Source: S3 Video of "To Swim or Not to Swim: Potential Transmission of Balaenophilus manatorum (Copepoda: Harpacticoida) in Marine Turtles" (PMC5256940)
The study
The authors collect live Balaenophilus manatorum, a small copepod living on turtle skin, from captive loggerhead sea turtle hatchlings, culture it with turtle skin flakes, and study its movement and feeding to ask how it passes from host to host.

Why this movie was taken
It compares swimming between developmental stages. Single copepods were placed in Petri dishes of filtered seawater and filmed under a magnifying glass (8-10x) with a colour camera at 25 frames per second. There is no stain or fluorescent marker. Labels name the stage: the first frame says copepodite II, the last copepodite V; the published caption lists copepodites III and V, so clips of three stages may follow one another. There is one panel, with a red clock at top right whose units are not stated and which may restart between clips. Playback may be slowed. No scale bar is visible in the first or last frame.

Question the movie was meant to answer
How does each stage move in open water, and does the movement differ between stages?

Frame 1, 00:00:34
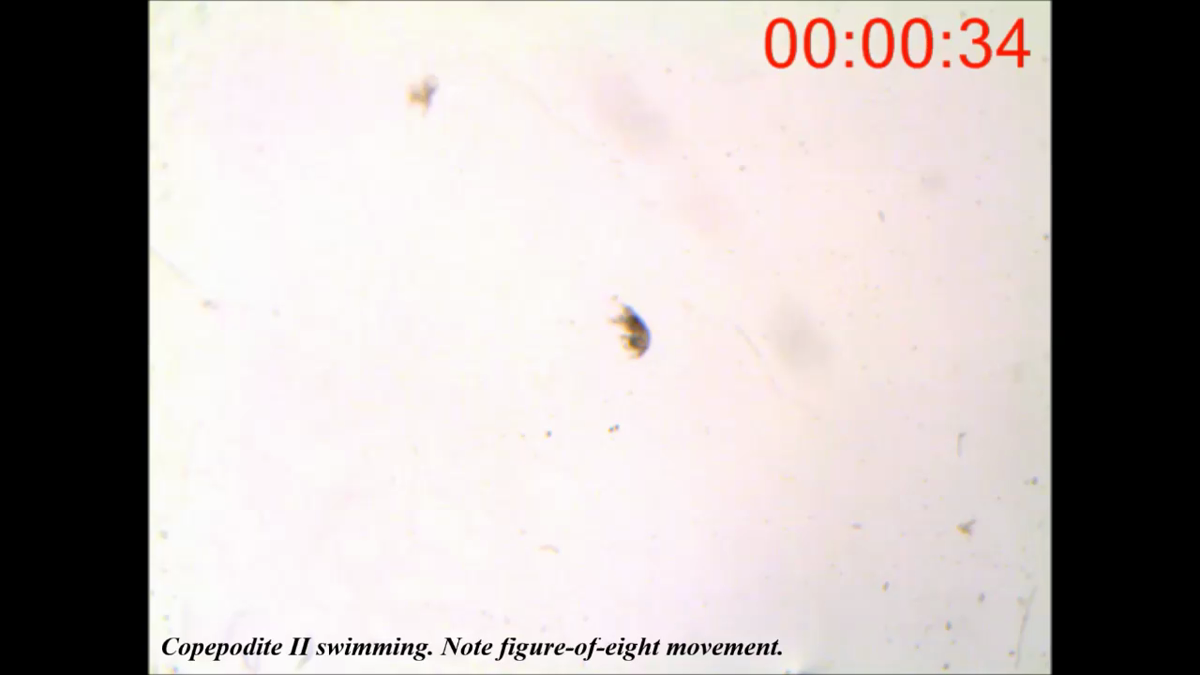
The animal is a juvenile Balaenophilus manatorum, a harpacticoid copepod that lives on turtle skin and feeds on it. In copepods generally, swimming legs are added over successive moults, so a copepodite II should have about three leg pairs where a copepodite V has more. In this species the first pair carries claws on both branches and the maxillipeds end in a hook, tools for holding skin [PMC10383839], so only the pairs behind it are likely to paddle. Left and right legs of a pair are joined by a plate and beat together; the power stroke sweeps back with setae spread, and the recovery stroke folds them to reduce drag. Here there is nothing to grip, so the movie asks whether the limbs of a young stage can carry it through open water, as a move to a new turtle might require.

At this moment the copepodite's body is strongly arched, with short projections, probably its limbs, on the concave and presumably ventral side. That fits a flexed phase of a stroke, but also a resting curl; one frame cannot show whether it is swimming. The figure-of-eight path is so far only the label's claim. The dark body contrast is natural, from gut contents or pigment. The smaller brownish object farther off could be a skin flake, a shed cuticle or another animal.

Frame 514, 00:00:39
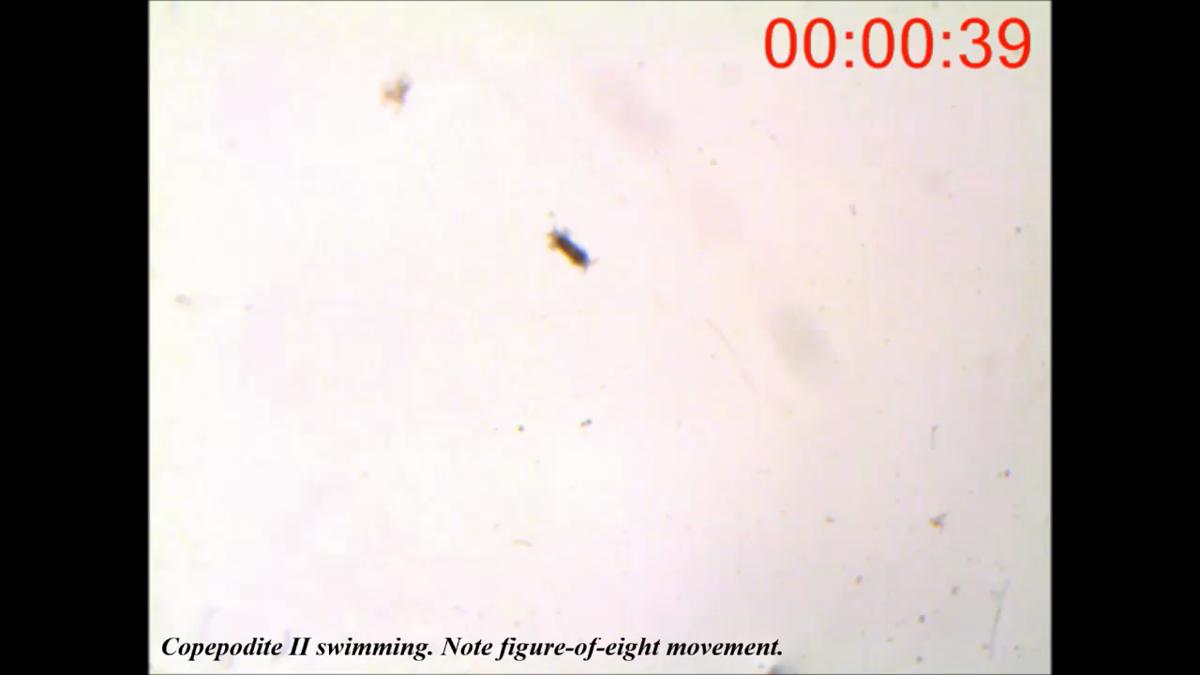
The copepodite swims a figure of eight. After resting in its curl until clock 35, it sweeps round in an open left-hand curve, turns right through about 200 degrees in a loop that nearly closes, then turns left through about 300 degrees in a second loop that crosses its own track. The two lobes, each little more than a body length across, bend opposite ways and meet at about the same place. Measured against nearby specks to remove field drift, it travels about ten body lengths, mostly within four clock units, yet ends less than one and a half from where it began. The clock runs back and replays the interval at half speed with the same route, so this is one bout, not two.

Its body alternates between strongly bent, extended and compact outlines, then straightens with limbs spread at one end. Trunk flexion and rolling probably keep redirecting leg thrust, but the strokes themselves are blurred, so the thrust could come from legs, trunk or both. The animal holds nearly the same place and posture at clocks 39 and 40, suggesting a pause. The initial arch was probably a resting or poised curl. The brownish object drifts with the specks, so it is probably inert, perhaps skin or shed cuticle.

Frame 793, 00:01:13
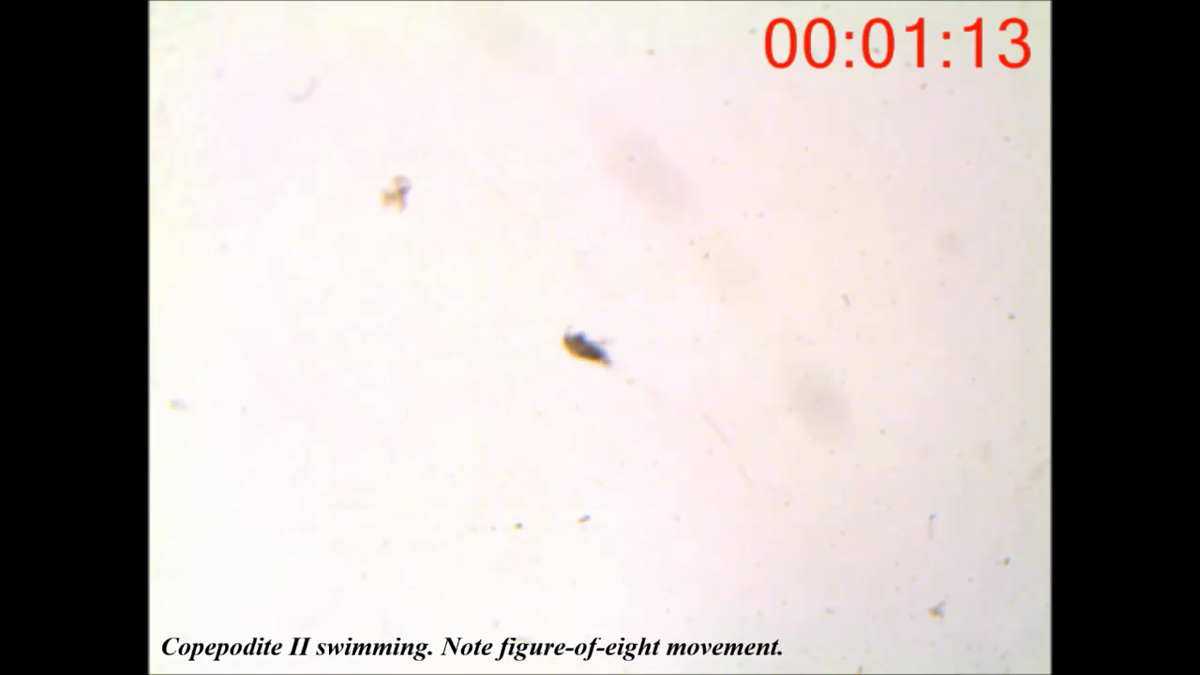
The copepodite is swimming again in a later stretch of the clip, and its path again closes into a figure of eight. From clock 1:05 it heads away, pauses at 1:07, works round a wide right-hand loop with a second pause at 1:10, and crosses its outbound track at about 1:12. It then turns left through some 230 degrees in a second, smaller lobe. By 1:13 it is within half a body length of where it began, after about thirteen body lengths of travel. The specks barely drift, so the movement is its own.

The trunk is strongly arched, limbs toward the hollow side, near the first pause at 1:07, straight at 1:08 as the animal moves off, and curved again at 1:10. This strengthens the idea that ventral flexion helps redirect leg thrust, while changing views of the limbs suggest rolling. Leg beats remain unresolved. Switching turn direction brings the animal back instead of carrying it away, so this pattern gains little distance; it could reflect limited steering in a young stage or local searching without host cues.

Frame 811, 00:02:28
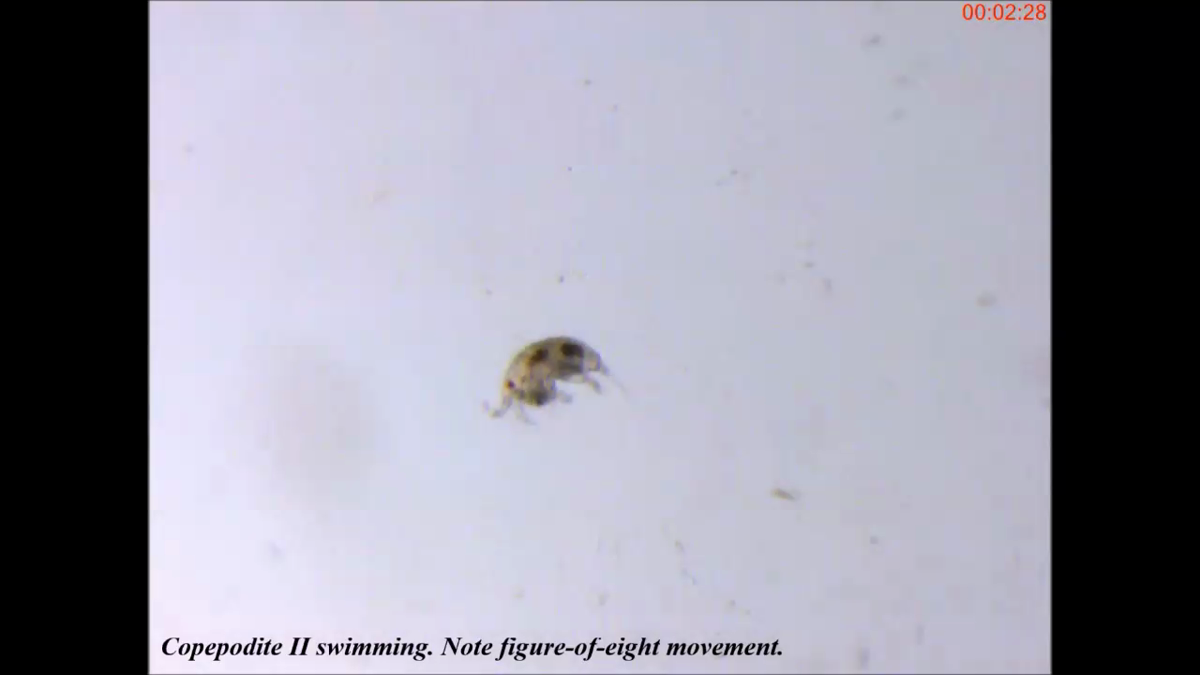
The copepodite is alternately arching and straightening its trunk, moving its limbs as it creeps headward. The new view, probably closer, shows it side-on, with a single eye, antennules in front and fine setae trailing from the tail. Its greater apparent size is not evidence of growth, and it may be another individual.

It starts arched, with hind limbs close to the tail. It then straightens and its head advances by about a quarter of a body length past stationary specks. Finally it arches again: the tail draws forward, the head slips back slightly, and the hind limbs swing down and away from the tail. Trunk extension and leg movement are therefore coordinated here. The limbs' return probably prepares another backward stroke, but the individual pairs cannot be counted, and legs and trunk may both provide thrust.

The translucent body now shows two dark internal masses, probably gut contents such as eaten turtle skin, making gut contents a likelier source of the earlier darkness than overall pigment. No figure of eight appears in this short stretch.

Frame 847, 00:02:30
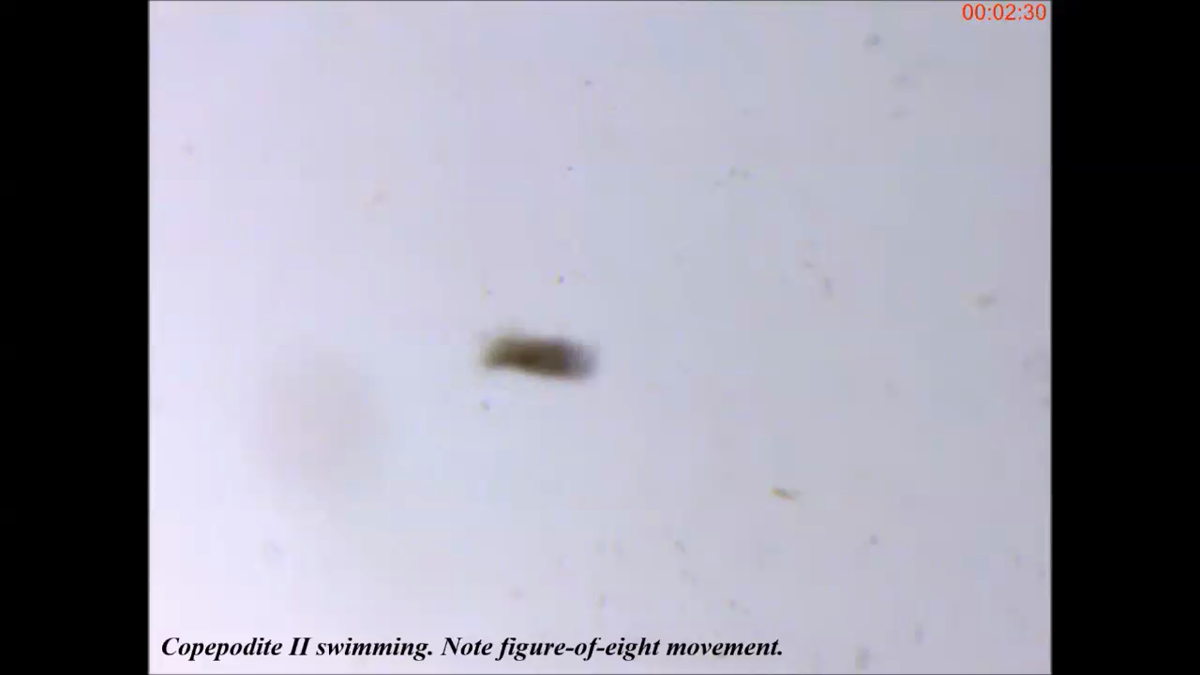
The copepodite flexes through another stroke cycle, then probably lifts off into the water above or below its former level. Its trunk first straightens while blurred limbs spread from the belly, suggesting they are beating, but the head hardly advances. When the trunk is arched again, the head lies about a third of a body length farther forward. The earlier link between straightening and advance is therefore too simple: thrust may peak elsewhere in the cycle, between these views.

The animal then becomes a compact, blurred shape that later looks longer, while nearby specks stay sharp. It has probably left the focal plane and may also be rolling and moving fast, so legs and gut masses can no longer be separated. Its net sideways displacement is small, consistent with a partly vertical path. A speck the antennae had overlapped is now exposed, hinting that the animal had been close to the dish floor. Creeping may be giving way to swimming, but no figure of eight is visible.

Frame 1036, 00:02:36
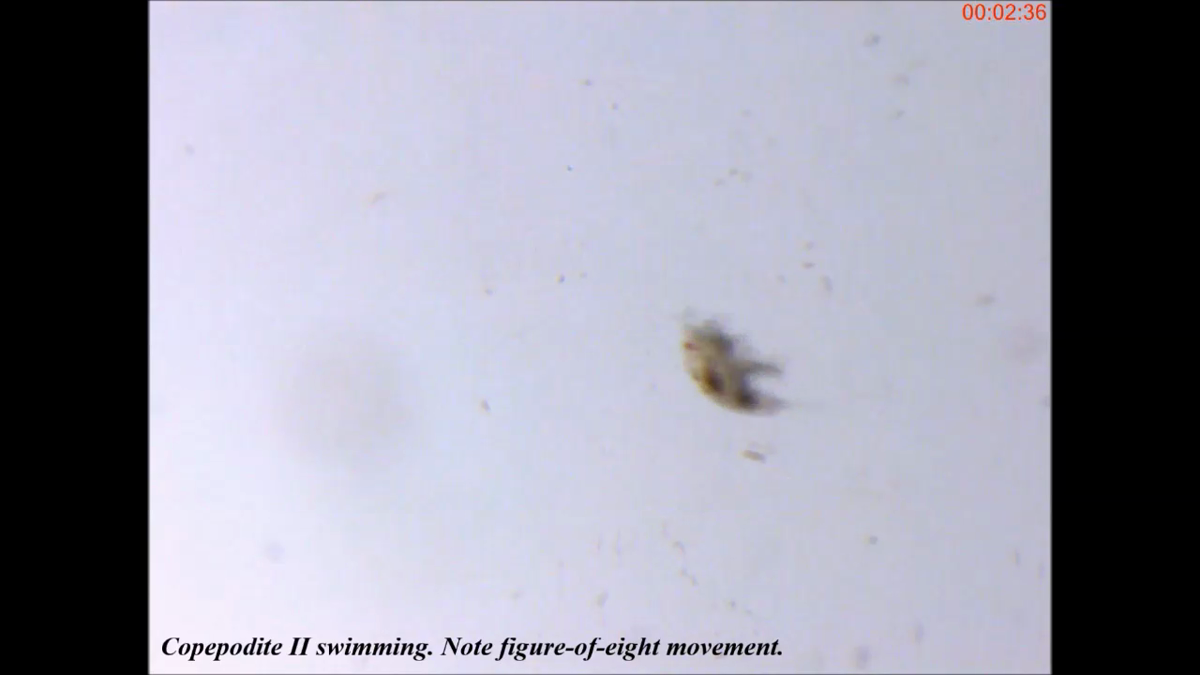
The copepodite is now swimming through a three-dimensional path that bends first one way and then the other. Having reversed its heading while out of focus, it shoots about two body lengths away, curves to the right and slows head-down. It then continues headward, and at 2:33 to 2:34 it tips out of the plane, reverses again and turns left through roughly 260 degrees. This second lobe crosses its own descending track and ends about a third of a body length from its position at clock 2:31. The first bend stays open, so the figure is less complete than in the two earlier bouts, but the switch in turning direction is the same. Repeated sharp and blurred views among still specks support the earlier idea of vertical movement.

The eye and belly limbs show that it rolls: it presents opposite flanks at 2:33 and 2:36. Yet the same flank faces the viewer at 2:31 and 2:33, so the first bend carries it toward its back and the next begins toward its belly. It can probably reverse its turn by flexing the trunk the other way; a roll may follow rather than cause the switch.

A loose fleck beside its path shifts and briefly blurs while other specks stay put. Water driven by the limbs probably moved it, although direct contact is possible. The strokes producing thrust remain unresolved.

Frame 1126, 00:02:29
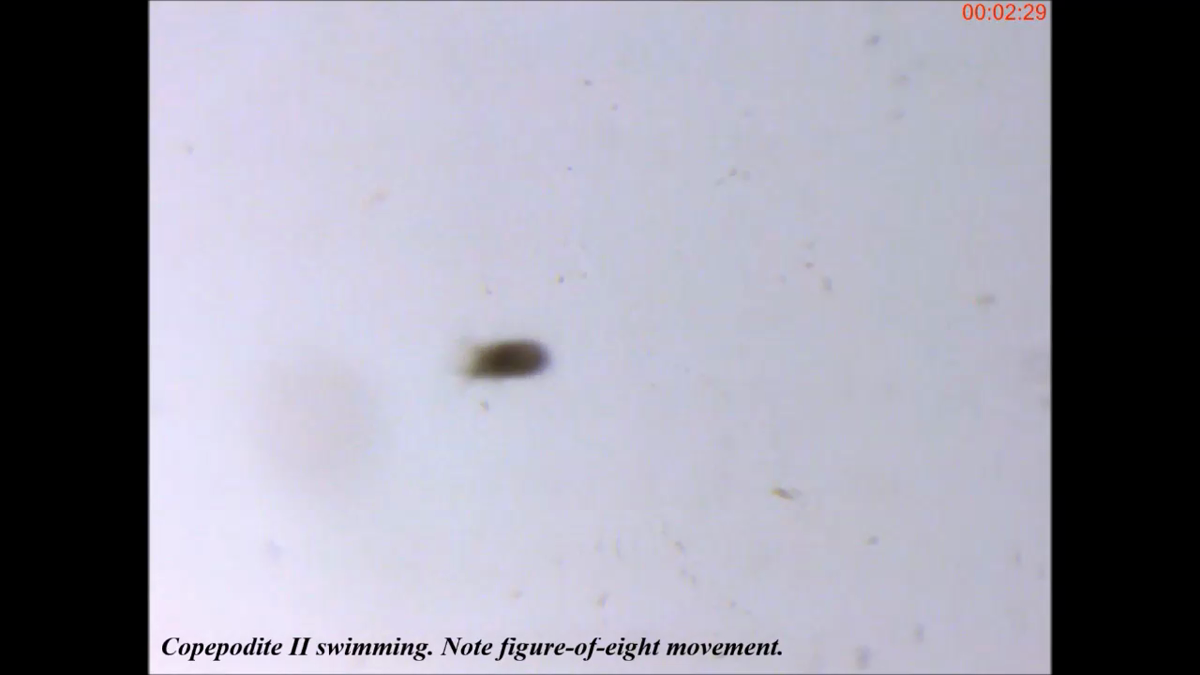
The copepodite bends its trunk both ways before lifting off, raising its tail toward the back as well as curling it toward the belly. The clock has run back and the displaced fleck is at its original place, so this is a slower replay of the earlier launch, not a new bout.

With the trunk arched ventrally, the head barely advances. The tail then extends while the limbs gather beneath the body. Next the tail tips upward, the limbs separate below, and the head moves forward by about a sixth of a body length. My emphasis on ventral flexion was therefore too narrow: dorsal and ventral trunk muscles probably act alternately, adding thrust or pitching the body while the legs push water.

The animal then turns into a foreshortened, dark view and blurs while the specks stay sharp, supporting rotation and vertical departure. Its darkness probably comes from light crossing more tissue and overlapping gut contents. The leg strokes remain unresolved.

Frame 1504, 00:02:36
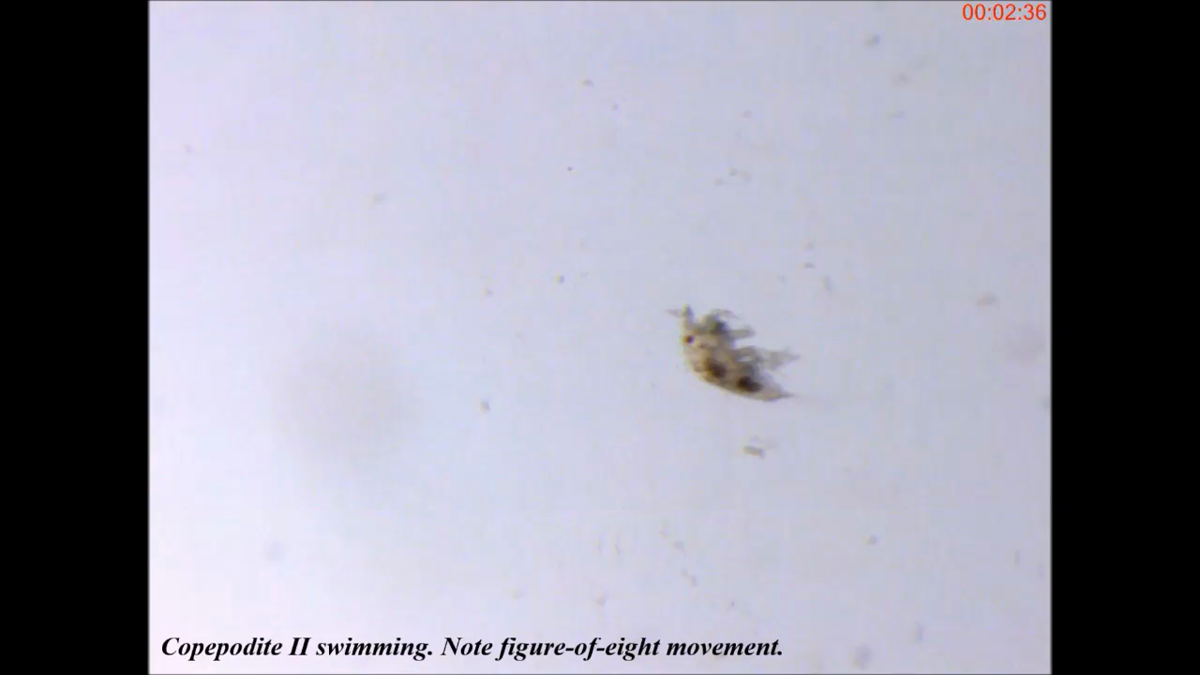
The copepodite repeats the previously seen loop because this is still the slower replay, but it now shows how the animal turns. Head-down at 2:31, it opens its ventral arch and splays its antennules while its head slips back slightly. It then moves about a body length headward by 2:33. Trunk straightening alone again brings no advance, so this phase may belong to recovery, with thrust coming later. At 2:33 the tail flips sharply up toward the back with the legs spread below; the body then shrinks to a dark, end-on blob and comes out heading almost the opposite way. The reversal is therefore probably a somersault through the vertical, with dorsal flexion helping to start it.

As the animal passes, the loose fleck is carried more than half a body length the opposite way, toward the tail. That is what backward-beating limbs would do by driving water behind them, strengthening the wake explanation, although a direct kick remains possible.

The animal next becomes a narrow, blurred spindle while the specks stay sharp, then refocuses side-on with the opposite flank showing. It has probably rolled outside the focal plane during the turn rather than simply pivoting in one plane. Individual leg strokes remain hidden.

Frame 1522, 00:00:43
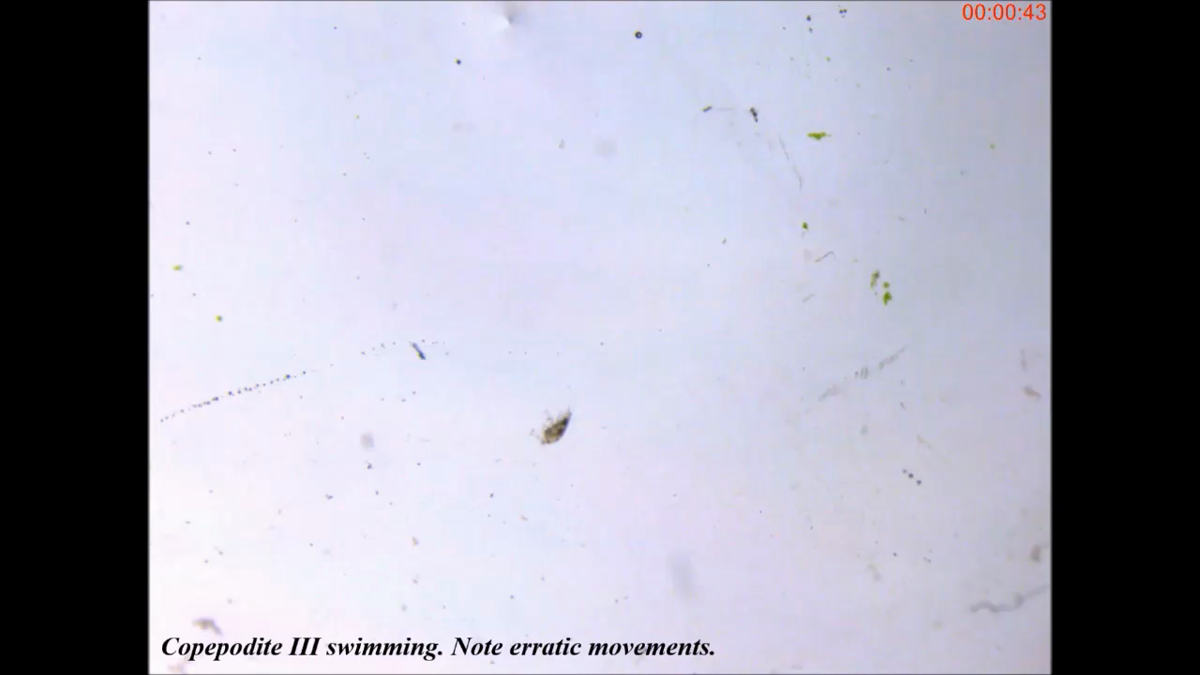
The subject is now a different stage, a copepodite III, so the change since the last frame is a new animal or clip and not a response. In copepods generally, the moult from II to III makes a fourth leg pair functional, which could give this animal more thrust. Whether it does here is untested.

The copepodite's trunk is fairly straight and tapers to what is probably the tail, with limbs or setae splayed from one flank and the opposite end. That posture fits part of a stroke, but a resting animal could look the same. Its small image probably reflects lower magnification. Dark internal patches again suggest gut contents. The label's "erratic movements" cannot yet be judged, since one position shows no path, speed or turn. The pigmented fragments scattered around it are probably algae.

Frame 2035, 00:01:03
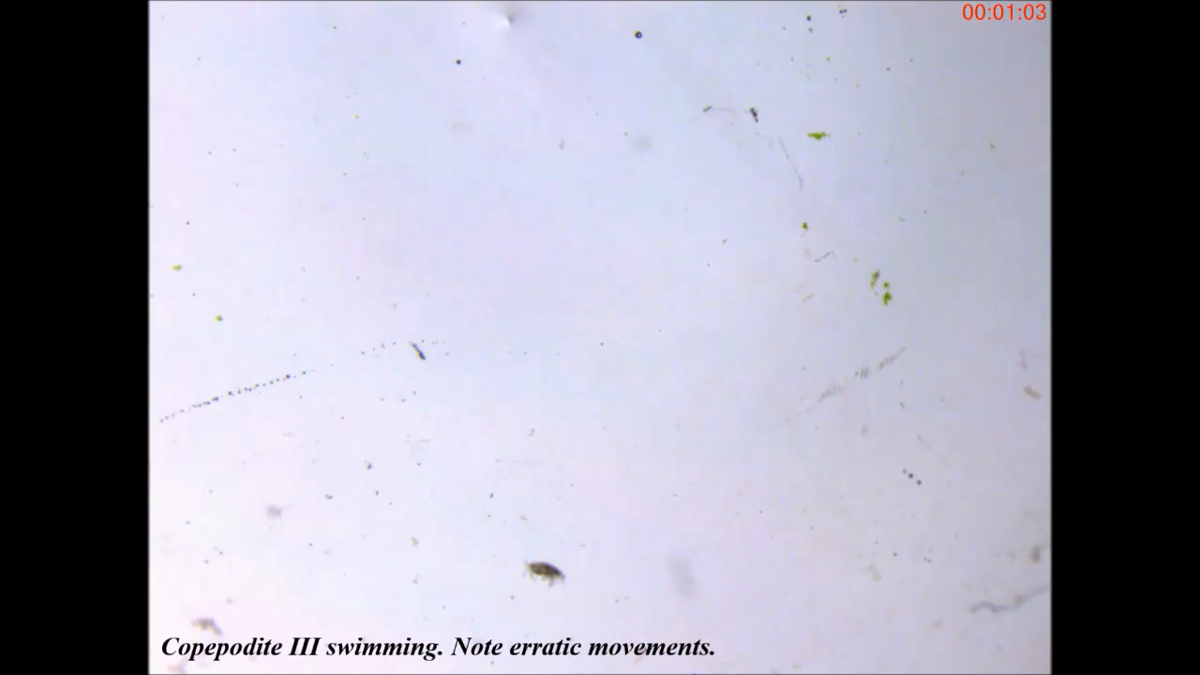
The copepodite III alternates near-stationary spells with darting moves and abrupt changes of course, so this stage can carry itself through open water, but without holding a course. From 0:43 to 0:45 it turns and bends its trunk with almost no net travel; it then swings left, swings back to the right, and by 0:48 is about three and a half body lengths away. The clock then skips to 1:02, when the animal is near its 0:48 position, having rested or wandered back unseen. It next goes about two body lengths one way, arches at 1:07, runs on, makes a tight complete loop across its own track at 1:09, and by 1:10 is nearly five body lengths from its 1:07 position. Still specks on the dish rule out current as the cause.

The arch near the 1:07 turn fits trunk flexion redirecting leg thrust, as proposed for stage II. It also loops as stage II does, so the extra leg pair does not by itself give straight travel, but it moves faster: its quickest dashes cover about ten body lengths per clock unit against about five in stage II. With one animal, that is only suggestive.

The clock has now returned to 1:03, so a slower replay is probably starting.

